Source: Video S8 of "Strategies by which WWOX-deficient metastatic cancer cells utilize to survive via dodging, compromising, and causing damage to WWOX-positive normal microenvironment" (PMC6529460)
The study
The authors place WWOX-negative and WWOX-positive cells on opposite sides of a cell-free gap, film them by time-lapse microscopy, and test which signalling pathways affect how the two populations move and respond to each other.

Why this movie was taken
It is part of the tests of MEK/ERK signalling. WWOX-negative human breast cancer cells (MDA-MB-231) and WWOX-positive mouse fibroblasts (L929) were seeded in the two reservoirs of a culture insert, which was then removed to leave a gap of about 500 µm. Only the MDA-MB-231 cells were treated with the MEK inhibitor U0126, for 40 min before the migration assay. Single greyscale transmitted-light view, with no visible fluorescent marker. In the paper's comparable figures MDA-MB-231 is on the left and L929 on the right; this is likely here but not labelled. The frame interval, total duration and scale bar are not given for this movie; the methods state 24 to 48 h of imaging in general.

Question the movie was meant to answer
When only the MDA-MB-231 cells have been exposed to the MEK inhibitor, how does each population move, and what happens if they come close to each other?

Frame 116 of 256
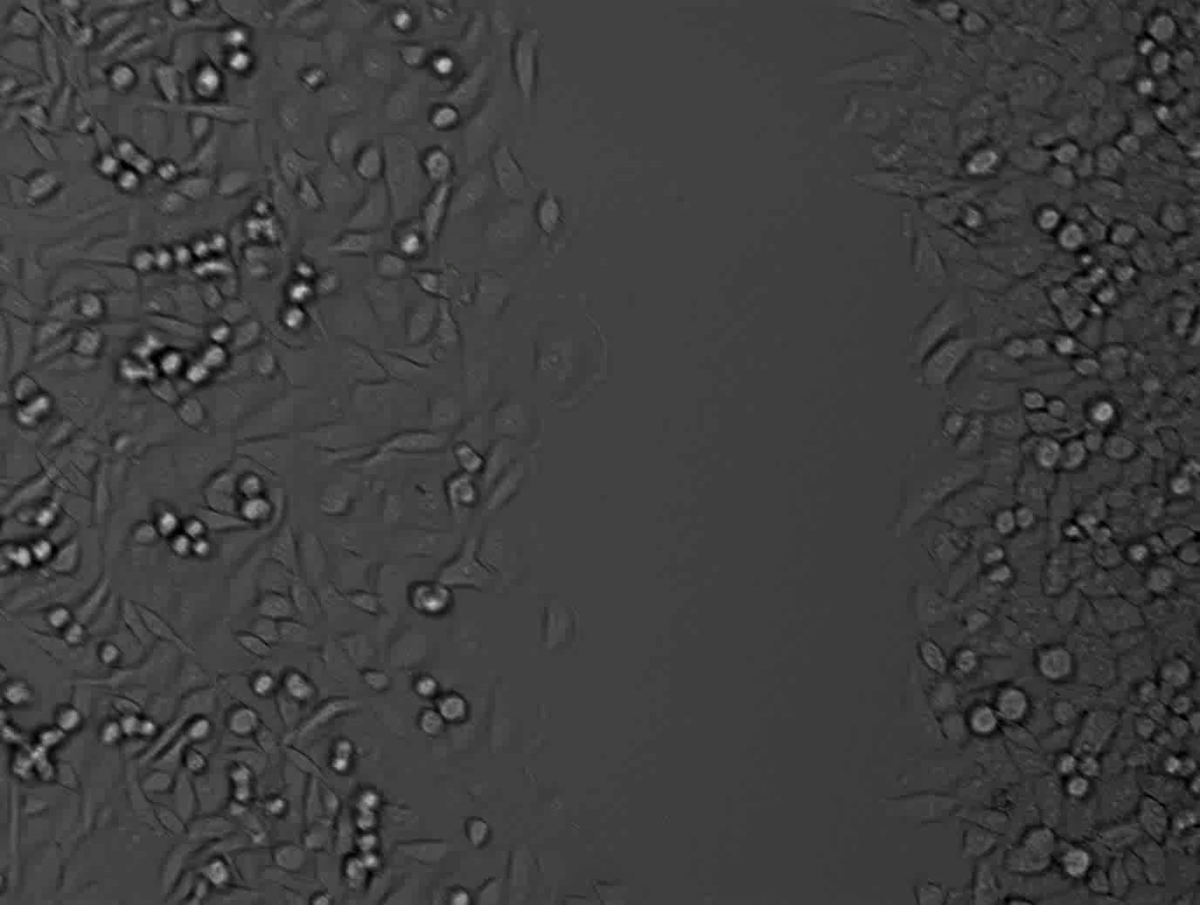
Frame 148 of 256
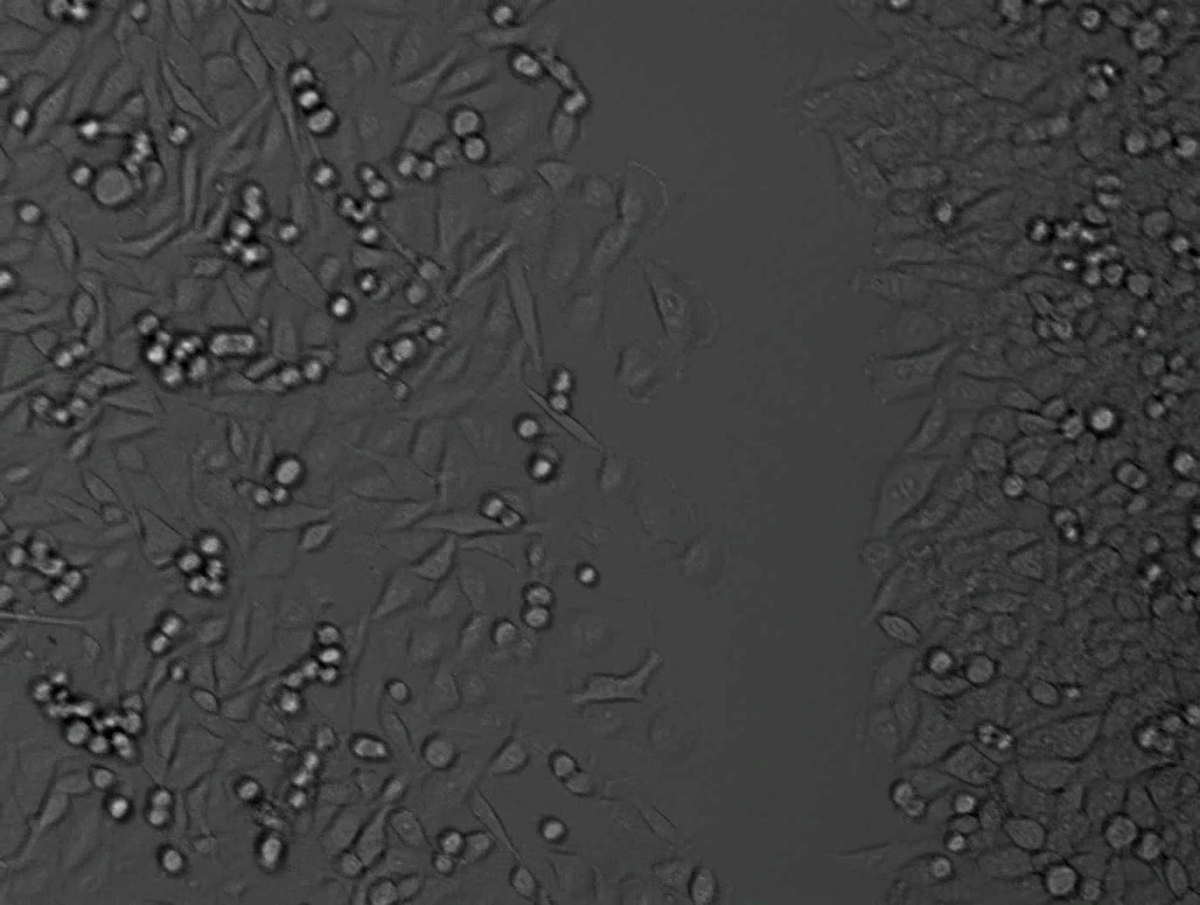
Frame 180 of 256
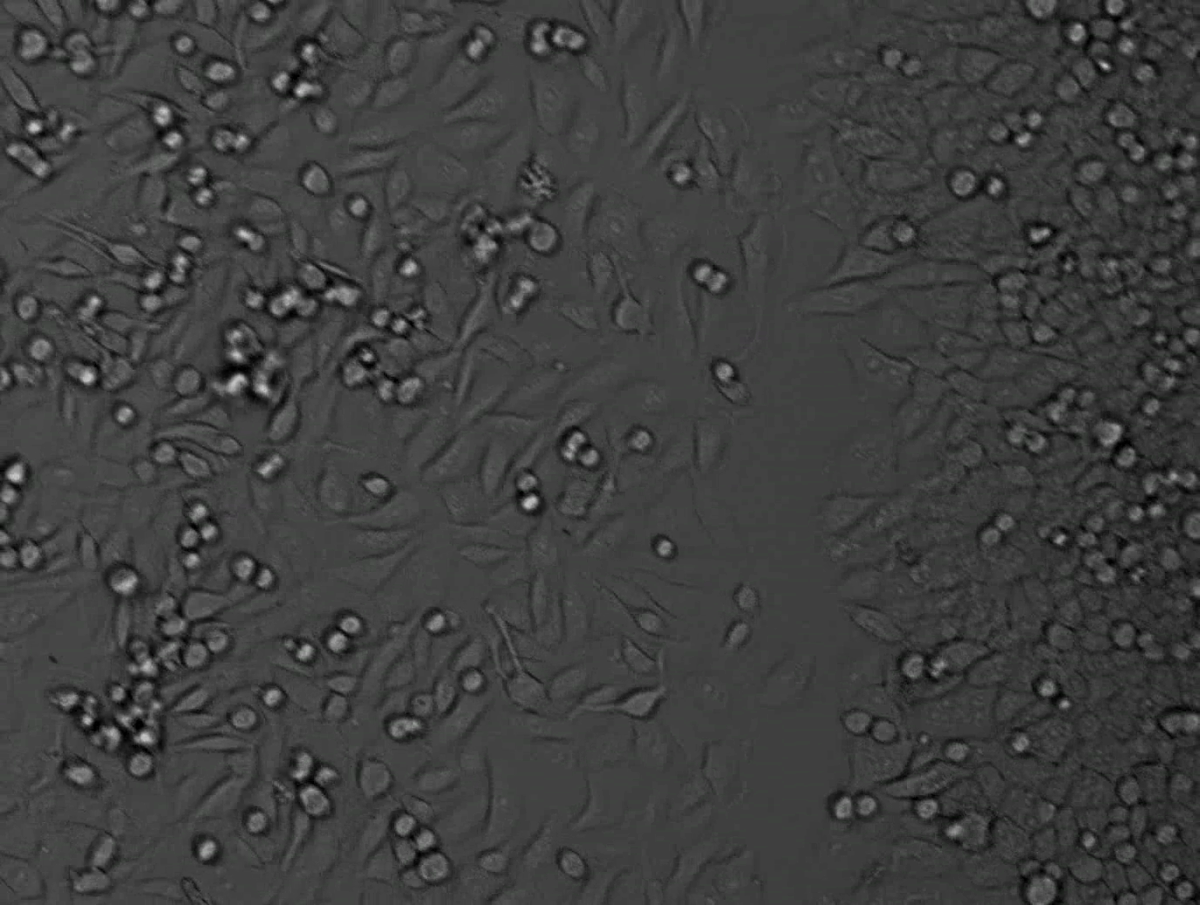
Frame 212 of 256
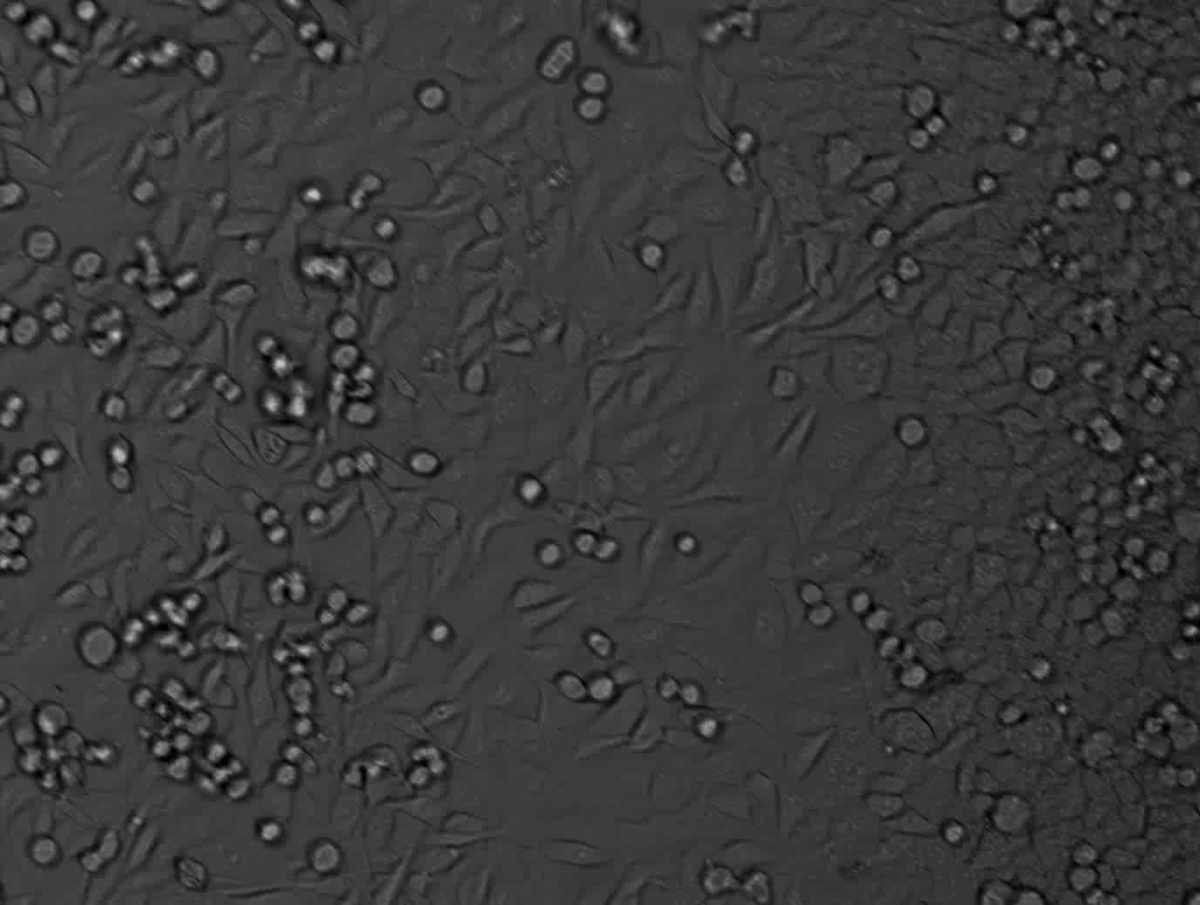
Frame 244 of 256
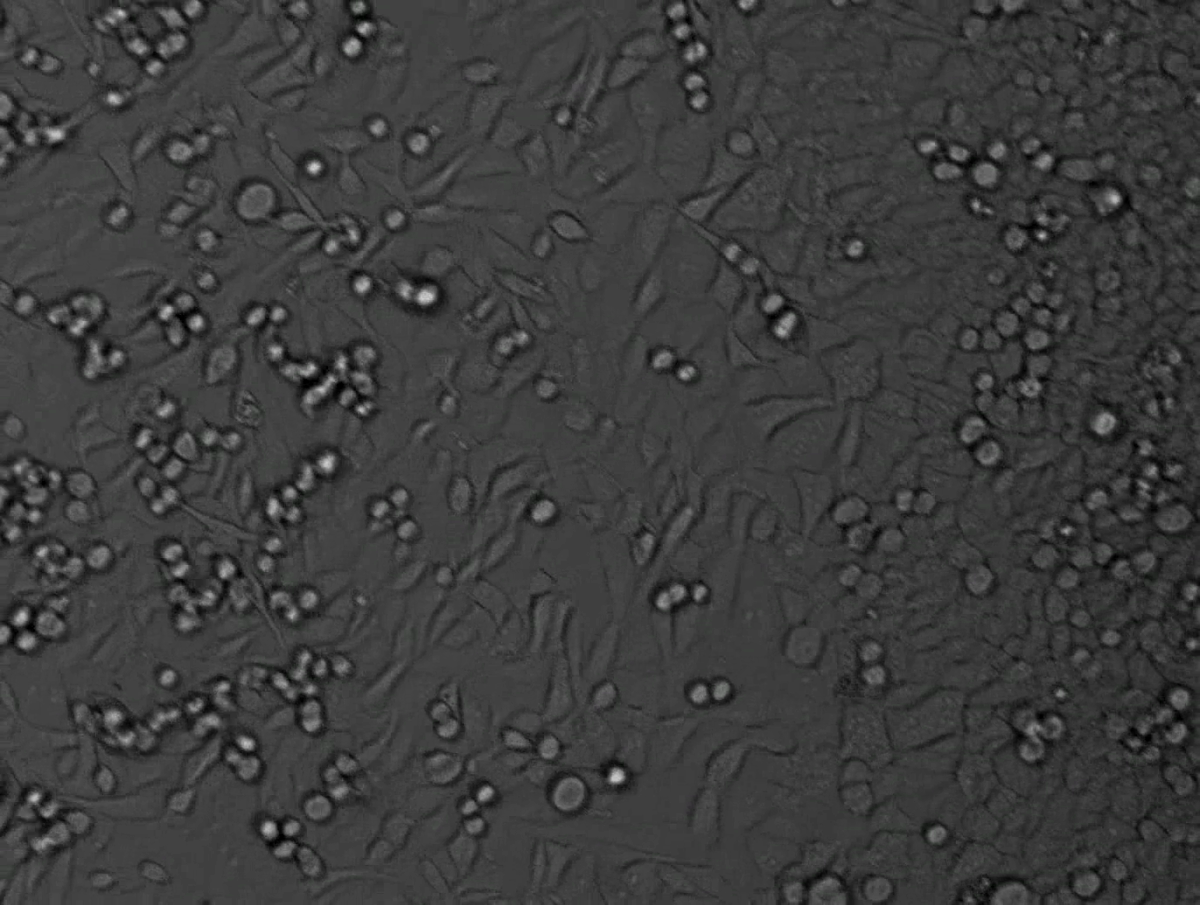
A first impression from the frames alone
Some daughters of probable multipolar divisions fail to respread, a possible source of the loose round cells. Seen: after the leader splits at about 165-169, one product flattens but a round pair remains for roughly 30 frames at the moving front. The early three-lobed division also left two round products and one flat one. At least three late products stay round to the end, but that follow-up is short. Several ordinary divisions, including ones on the right, flatten sooner. Known: multipolar division usually gives aneuploid, often poorly viable daughters. Inference: abnormal divisions may feed the growing population of loosely attached round cells, which would link two observations the notes treat separately.

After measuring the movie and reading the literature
Some cancer daughters stay round after ordinary divisions
After a cancer cell at the moving edge split into at least three parts, two parts stayed round for about 40 frames and then flattened, and daughters of some ordinary two-way splits stayed round as long, so staying round does not require an abnormal division.

What could not be tested comes first. DNA is unlabelled, so 'multi-lobed' is a shape and not a proven multipolar spindle; there is no viability marker; and no untreated movie was usable. My comparison of division types is small and leans against me: 2 of 3 multi-lobed left divisions were slow to flatten, against 4 of 12 two-way ones (p=0.53; strictest version 2 of 2 against 2 of 10, p=0.09).

When an attached cell divides it rounds up, splits, and its daughters normally flatten again. The first reader saw daughters of apparently abnormal divisions stay round and proposed that these feed the loose round cells accumulating on the left.

The central event is real. A leader cell is a sphere by 159, splits at 165 into three or four lobes, one lobe flattens at about 170, and a bright round pair remains. But the reader's window stopped one frame early: the pair dims at 206 and is flat by 210-212. The early example also respreads, at about 81-85. The late one is contaminated by a round bystander. So in both well-followed cases this is a delay of about 20 to 40 frames, not a failure.

Nor is it confined to abnormal divisions. Of 12 legible two-way left divisions, 8 flattened within about 8 frames and 4 stayed round for 20 frames or more. Two of those are clean: #80 stays a round pair for 28 frames and then spreads, and #186 is tracked frame by frame for 46 frames and is still round at 255. The other two, #163 and #23, have neighbours that blur identity. In Video S7, 2 of 4 legible two-way divisions also left long-lived round daughters; one pair joined a round cluster and one daughter may have died, so recovery is not universal.

Abnormal divisions are unlikely to be the main supply. About 47 round objects are present at frame 2, rising to about 163 over an expanding field (detector not hand-checked); I found three legible multi-lobed left divisions.

The best explanation is weak, often reversible attachment after mitosis; the attachment part is inference. The nearest opened paper, PMC8124513, already reports that most floating cells in two cancer lines arise at or just after division, with none, one or both daughters detaching and later reattaching, and says MDA-MB-231 seems similar. The source paper, including Fig. S7a-c and its video legends, reports no division fates. The phenomenon is ordinary; the proposed specific cause is not supported, though a modest slowing after abnormal division stays open.

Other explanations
1. Abnormal divisions are slower on average, though not exclusively (about 20%). Counts lean this way (2/3 v 4/12) but do not separate from chance. 
2. Multipolar division specifically yields inviable, non-spreading daughters that are the main source of the round pool (about 3%). For: multipolar daughters are often poorly viable (abstract opening of PMC6422193). Against: the two followed cases respread; two-way daughters also stay round; about 47 round objects exist at frame 2; only 3 legible left cases against a rise of about 100 objects (inference; undetected cases in crowds possible). 
3. Round pair was a drifting pre-existing doublet. Rejected for leader, #80 and #186 by continuous tracks; real for the late case, possible for #163 and #23. 
4. Lasting U0126 effect. Not testable; loose round cells are also present in S15 without U0126, so their presence needs no inhibitor. 
5. Non-mitotic detachment. Possible: #180, a round cell appears at 211 after both daughters flattened at 209-210, may be a passing cell.

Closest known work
PMC8124513 (opened, passages), nearest: in C33a and SW620 time-lapse most or all floating cells arise during or shortly after division; none, one or both daughters detach; floating cells reattach; MDA-MB-231 'seems to behave more as' those lines. Left as new here: only that 4 of 12 legible two-way and 2 of 3 multi-lobed divisions in one U0126 movie were slow, a descriptive detail. 
PMC7614879 (opened, passages): Ras-ERK speeds respreading and makes it asymmetric in MCF10A, reversed by MEK inhibition; minutes, not tens of frames. 
PMC5431940 (abstract opening only): viable floating MDA-MB-231 after metformin plus 2-DG. 
PMC6422193 and PMC6721694, abstract openings only: multipolar division and progeny fate in other settings.

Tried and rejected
First sphere detector gave no output, presumably a time-out; rerun at half size recovers both known spheres. Duplicate test in a check spoiled by unsigned wrap. Full rates abandoned: crowding makes most of 98 left tracks unscorable. S6 strips too crowded. S15 opened as an untreated test and found too small and partial to score. S7 cases B, C, E, F, G not used: neighbours, frame edge, already split at the start of the strip, or too short a follow-up.

